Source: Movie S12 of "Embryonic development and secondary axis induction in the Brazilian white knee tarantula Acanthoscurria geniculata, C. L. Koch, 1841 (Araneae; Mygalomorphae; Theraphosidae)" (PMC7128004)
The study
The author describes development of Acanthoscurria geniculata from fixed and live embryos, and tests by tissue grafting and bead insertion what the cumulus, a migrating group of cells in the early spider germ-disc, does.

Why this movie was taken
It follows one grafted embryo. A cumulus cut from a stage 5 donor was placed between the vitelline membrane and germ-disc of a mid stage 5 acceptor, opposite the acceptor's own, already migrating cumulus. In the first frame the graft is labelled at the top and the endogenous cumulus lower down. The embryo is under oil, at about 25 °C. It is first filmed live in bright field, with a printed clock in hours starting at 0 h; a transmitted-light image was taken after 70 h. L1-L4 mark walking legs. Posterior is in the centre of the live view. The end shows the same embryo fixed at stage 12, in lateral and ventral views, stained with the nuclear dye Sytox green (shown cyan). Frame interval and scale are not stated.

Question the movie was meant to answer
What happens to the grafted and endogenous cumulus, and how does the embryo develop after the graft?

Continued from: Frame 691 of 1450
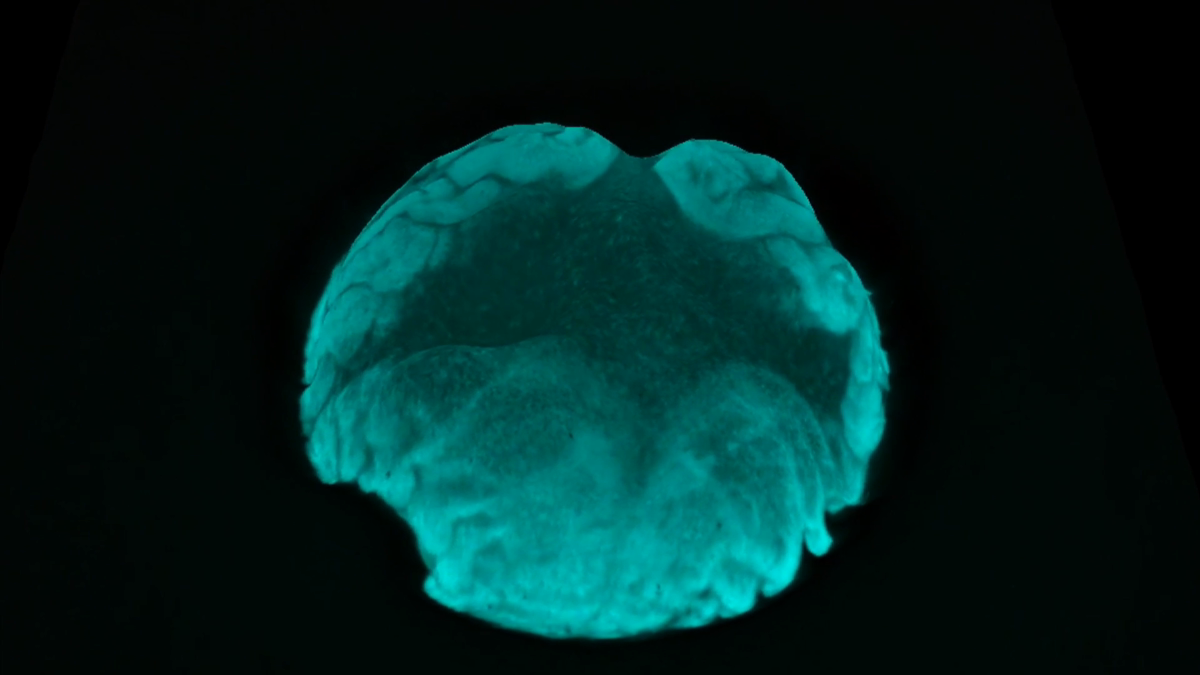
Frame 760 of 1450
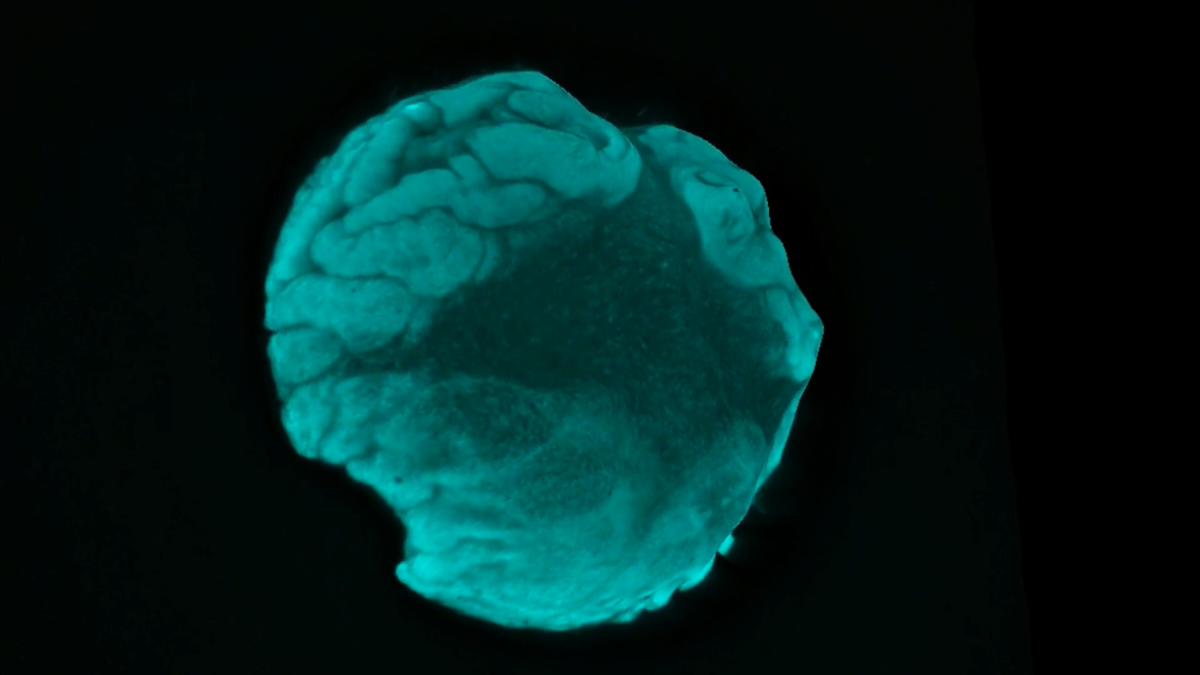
The fixed embryo is still only being turned, but the axis coming toward us now looks like a properly ordered body. Its grooved head lobe leads into a series of long, nucleus-dense limbs separated by dark clefts, followed by the opisthosoma. What looked edge-on like a chain of rounded lobes is therefore a row of elongated appendages, probably mouthparts and then walking legs, matching the outgrowth seen live. The fold at the head margin is probably invaginating brain tissue. Farther round, more elongated lobes are emerging, perhaps limbs of the opposite row across this axis's ventral midline.

The other axis has not shrunk: its head, limb lobes and banded opisthosomal dome narrow steadily as they rotate away, and the straight edge there probably marks where the imaged volume ends. The weakly stained yolk region between the axes remains continuous, still consistent with a shared dorsal side. Whether this band has complete left and right halves needs the full ventral view.

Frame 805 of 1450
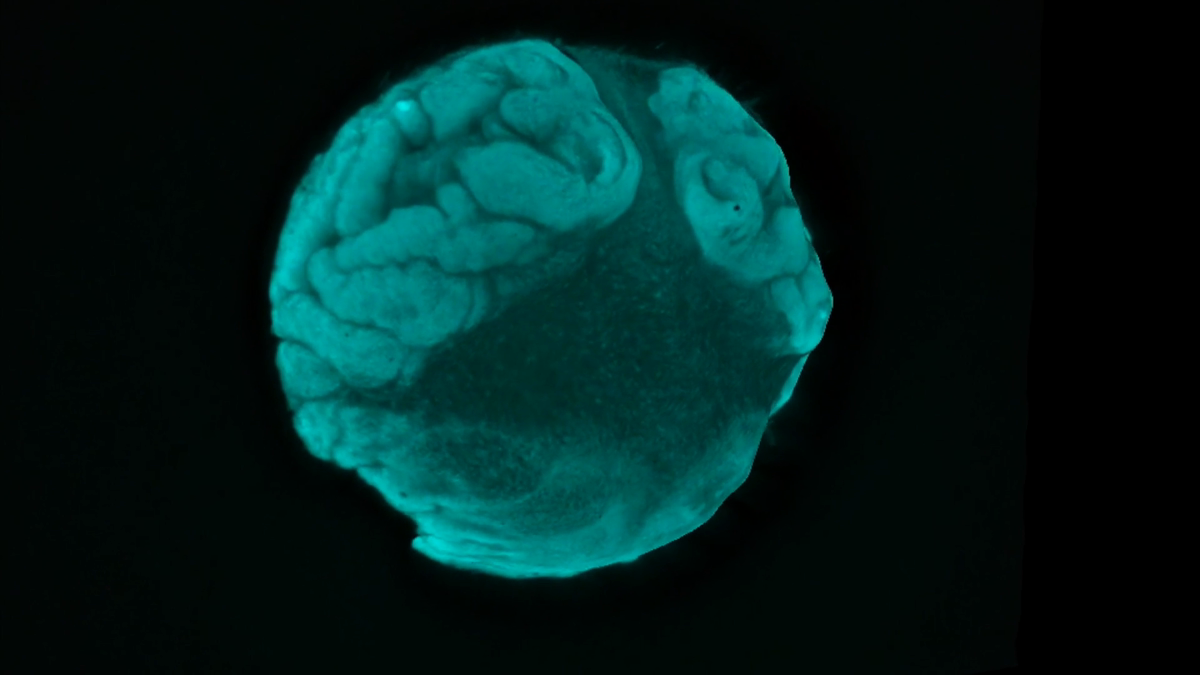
The fixed embryo is tilting its anterior toward us, and the two axes now look headed separately. On each, a crescent furrow cuts into a rounded, nucleus-dense lobe, deepest-looking on the nearer axis. In other spiders the head ectoderm folds inward like this as brain tissue forms, so each axis has probably built its own. A strip of sparse nuclei runs on between the heads, as expected if the yolk-rich region between the axes separates them as far as the front.

The nearer axis also begins to show two sides. A large lobe beside the head, probably a chelicera, and a limb with a small knob at its base, perhaps a pedipalp, seem to have counterparts across a darker gap, which may be this axis's ventral midline. Mirror pairing would favour a complete bilateral body over a half-axis, but the far side is still foreshortened.

The banded opisthosomal tissue narrows only because it is turning away.

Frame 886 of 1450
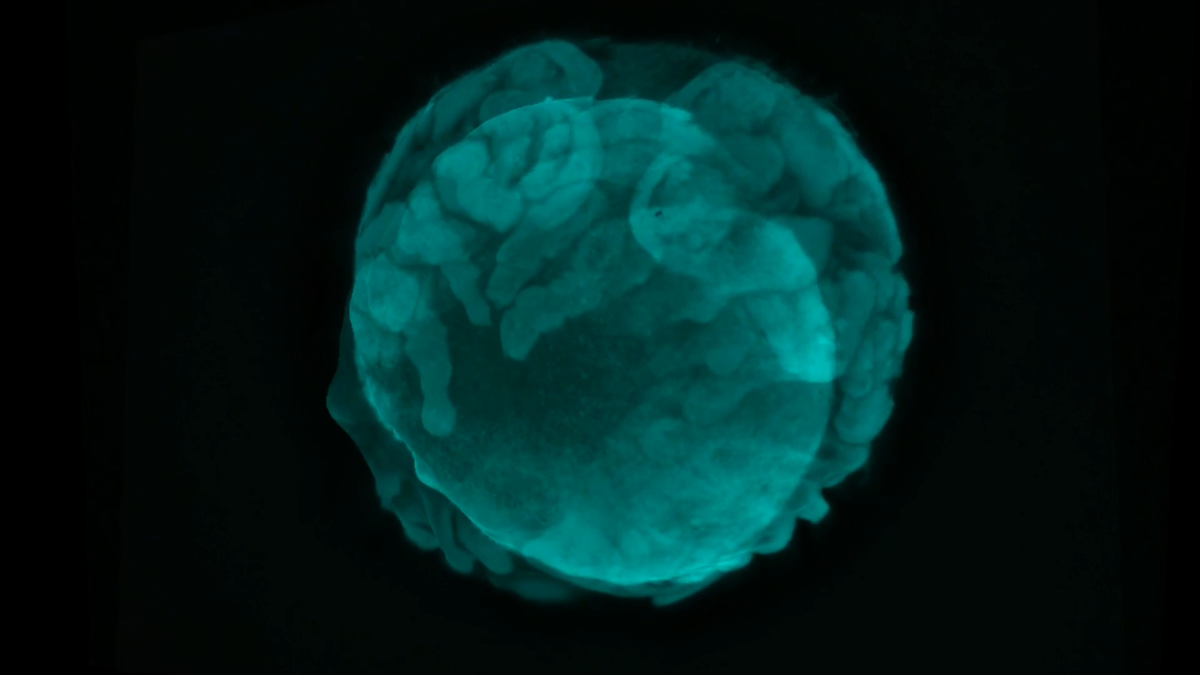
The fixed embryo does not develop here; turning it brings the second axis into clear view, and that axis looks built to the same plan as the first. Its head lobe, with a crescent furrow beside a rounded core, is joined to a large blunt lobe, probably a chelicera. A second rounded lobe sits beside this head lobe, so the head probably has left and right halves separated by a dark gap. From behind emerge closely packed, elongated appendages, probably a mouthpart and walking legs, and short projections toward the posterior, possibly opisthosomal. The strip of sparse nuclei still separates the two heads. Two ordered, apparently bilateral bodies fit the acceptor disc having been patterned twice, rather than one axis simply being split into halves.

At the end, another view of the specimen, probably the ventral one, is superimposed. The crossing contours are therefore not anatomy. Slender, round-tipped limbs over weakly stained yolk appear to belong to the incoming view, but which axis carries them is not yet clear.

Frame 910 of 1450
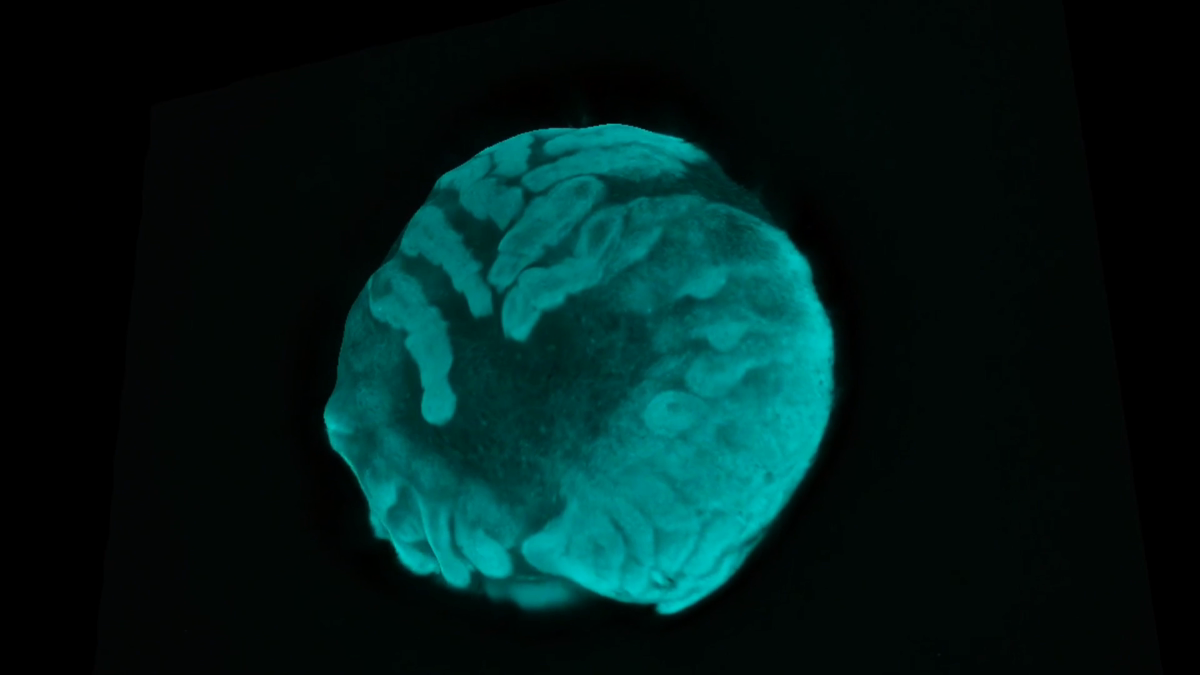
The fixed embryo now shows an axis from its ventral side, where it looks like two half-bodies facing each other across yolk. Long, nucleus-dense limbs, probably walking legs, come from both flanks with their tips toward the gap. Constrictions and a rounded tip on the clearest leg suggest developing joints. The slender limbs do belong to this view, as the previous image has fully faded.

Behind the legs on one flank, about four short buds lie in series, the last the roundest. They probably mark opisthosomal segments 2–5. In this tarantula segments 2 and 3 form book lungs, segment 4 only rudimentary anterior spinnerets that later vanish, and segment 5 the well-developed posterior spinnerets (PMC10746769), so a prominent last bud would fit. Projections along the opposite edge may be partners of these buds, though seen obliquely. Banded tissue near the posterior fits further segments.

In this species a thin ectodermal layer, the ventral sulcus, spans the splitting halves of the germ band (PMC10746769), and this yolk gap is probably that sulcus, unlike the dorsal yolk between the axes. Legs are thus followed by opisthosoma in normal order, but this view alone does not show which cumulus patterned which side.

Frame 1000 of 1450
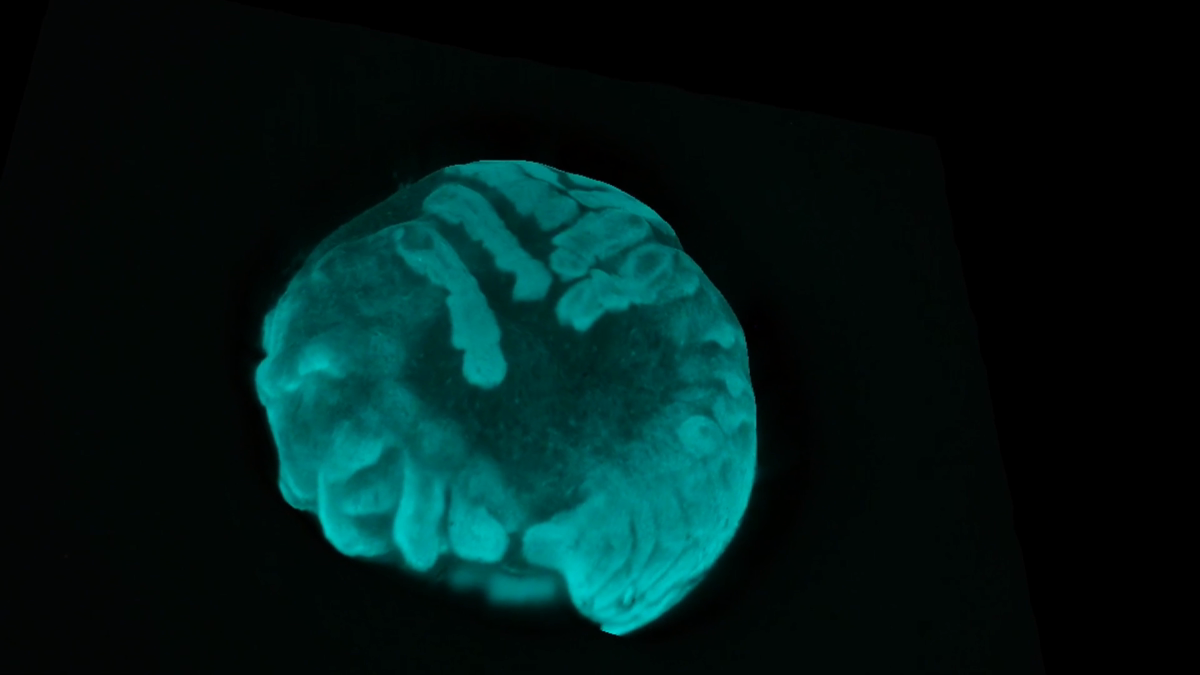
The fixed embryo is only being turned, but the far flank of this axis now shows its own leg series, which supports a two-sided body. Its hindmost leg, probably L4, can be followed from a folded base to a rounded tip. The hindmost leg of the facing flank, now seen more end-on, lies across the same yolk gap at about the same level. Matching levels suggest that the two halves were segmented in register before the gap parted them.

Behind each hindmost leg lies a stretch of weaker, limb-free Sytox signal, perhaps including the first opisthosomal segment, which forms no limb buds in other spiders. The two halves look less alike farther back: one carries small serial buds and finely banded tissue, the other thick, finger-like lobes between deep clefts. These could be bulging opisthosomal segments or misshapen limb buds, so my earlier suggestion of simple partner buds was too confident. Disturbed patterning where the axes join might explain this, although viewing angle exaggerates it.

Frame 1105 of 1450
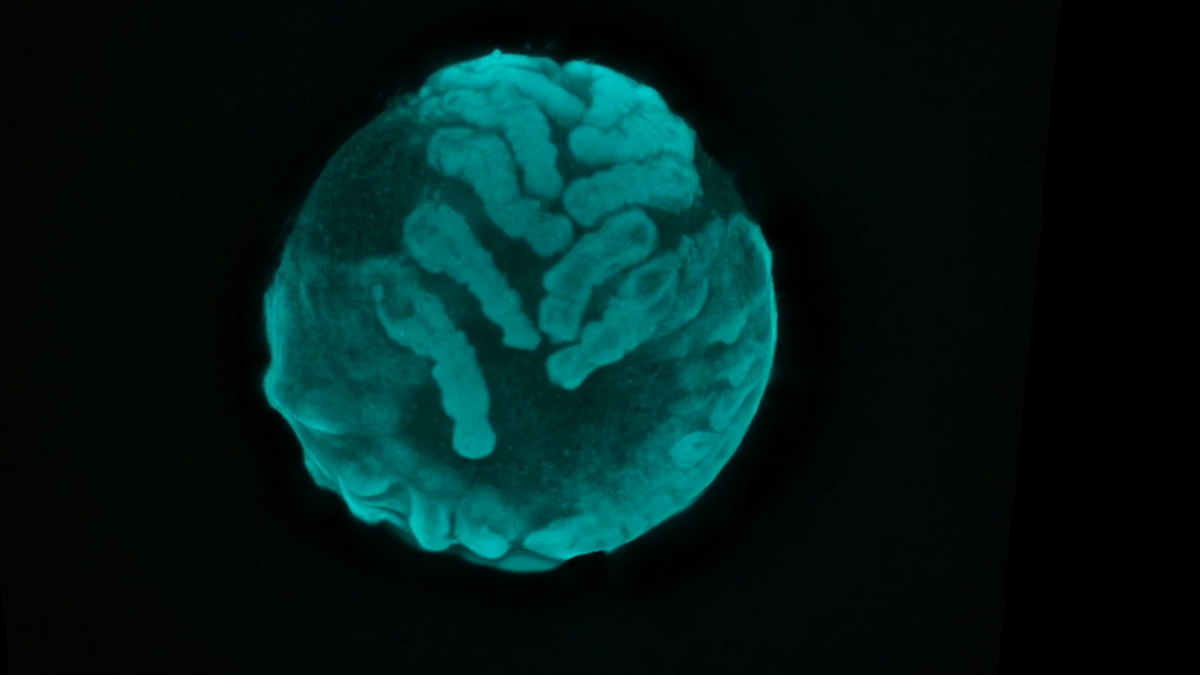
The fixed embryo is only turning, but bringing this axis's anterior toward us reveals two facing leg rows in matching order, the best evidence yet for a complete bilateral prosoma. Counting forward from each hindmost leg, about four elongated limbs can be followed on each flank, probably L4 to L1, with more crowded, nucleus-dense lobes ahead of them, probably pedipalps and head appendages. Shallow constrictions near several leg tips fit podomere boundaries forming.

Several leg tips nearly meet, but the surface between the two rows carries Sytox signal about as weak as the open yolk gap behind L4, and the leg bases stand far apart. The ventral sulcus therefore probably runs on between the leg-bearing segments, with the long legs reaching across it. Sparsely nucleated yolk also appears beyond the leg bases on both outer sides, where dorsal territory should lie. With cumuli at opposite edges, each axis probably formed between the two sources, ventral midway and dorsal toward each.

The misshapen posterior lobes shrink only because they rotate away, so their identity stays unresolved.

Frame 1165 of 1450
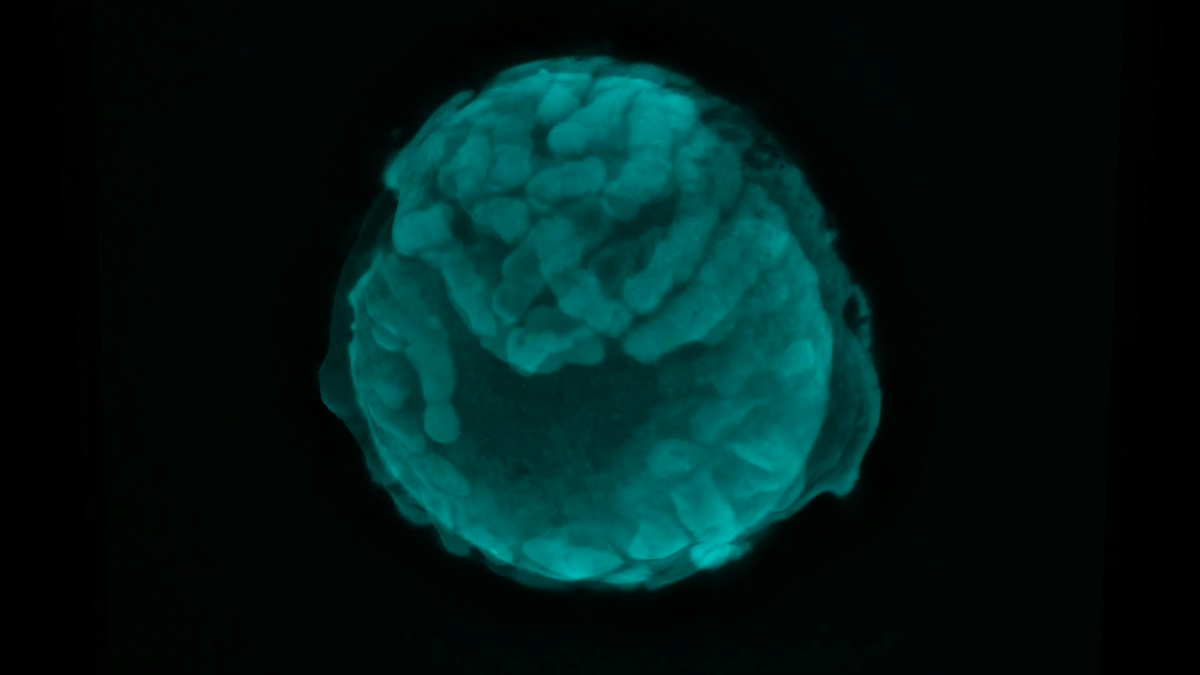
The fixed embryo is only turning, which brings the flank behind one hindmost leg face-on and shows an orderly half-opisthosoma. After a limb-free stretch, about four small, nucleus-dense buds follow one another toward the posterior, the last the roundest and with a darker centre, perhaps a hollow or pit. Several sit at the yolk-facing end of a tapering strip, as expected if each bud forms at the ventral edge of its segment, beside the ventral sulcus. This strengthens the reading of book-lung and spinneret primordia (probably opisthosomal segments 2–5) on this side. The opposite half still carries its thick, uneven lobes, so any disturbance probably affects segment shape locally rather than segment formation throughout the axis.

At the end another view of the specimen is superimposed. The apparently crossing legs and the loose outer rim are therefore two overlapping images, not tangled limbs or a shed membrane. The incoming view also contains crowded, limb-like lobes, possibly the other axis's ventral side, but ownership cannot be assigned until the overlap clears.

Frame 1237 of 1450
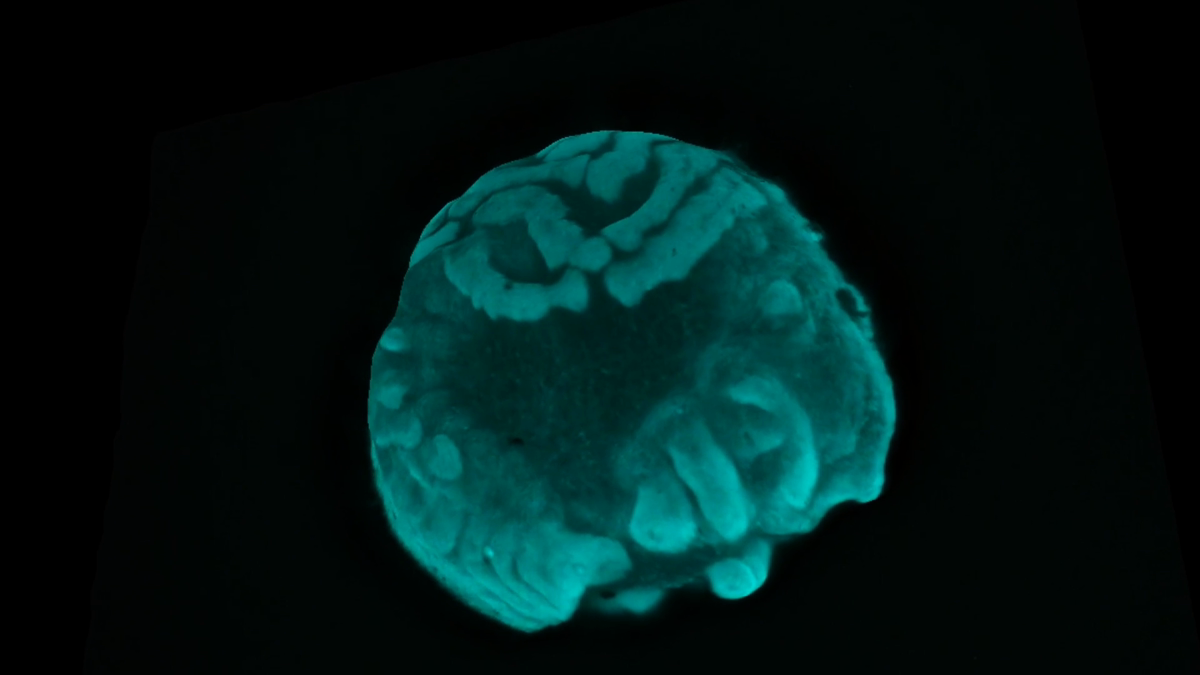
The fixed embryo is only being turned, and this new ventral view shows the other axis. With the head uppermost, the regular buds now lie on the opposite body side from the previous view, which turning one body cannot do, and the leg postures differ too. The hindmost legs, one curled and one nearly straight, almost meet tip to tip. Behind them the halves part around sparsely nucleated yolk, the pattern expected of a ventral sulcus.

As the posterior tilts forward, one flank shows about four small buds leading into closely banded tissue, probably serial opisthosomal segments. The opposite flank has one clear bud, then a curved ridge around a deep hollow, a finger-like lobe and a blunt block, ending at a ragged gap. These are nearly the mirror image of the misshapen half of the first axis, so the irregular halves probably adjoin the same dorsal side, while the regular halves share the other. Such matching argues against viewing angle or random fixation damage. A mechanical or patterning effect local to that dorsal side is more likely, possibly including injury from grafting. Anterior legs flatten only because they rotate away.

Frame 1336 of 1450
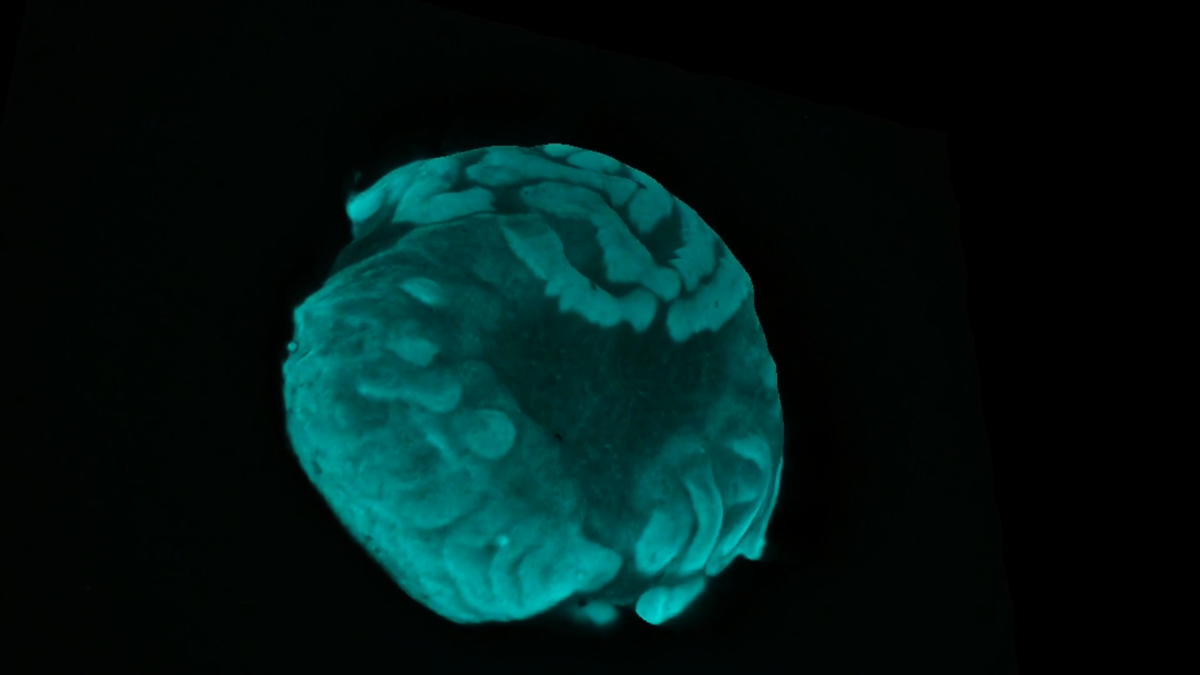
The fixed embryo is only being turned, but one half-opisthosoma now faces us and looks regularly segmented. Four nucleus-dense buds follow the limb-free stretch behind the hindmost leg. The third is drawn out across the flank, and the last is a round knob near the yolk gap. These fit the book-lung and spinneret primordia proposed earlier. Behind them, nested curved bands run to a blunt lobe, probably later, limbless segments approaching the shared posterior. Tissue outside the buds carries a broad, moderate Sytox signal, so this flank probably has a continuous sheet extending toward dorsal.

The opposite half narrows as it rotates away, yet its stub, straight finger and curved ridge around a hollow stay separate. The two halves come close at the posterior, with further lobes just beyond, so the disturbance lies near where the axes probably join. One flank still ordered its segments normally; why its partner is misshapen remains unknown.

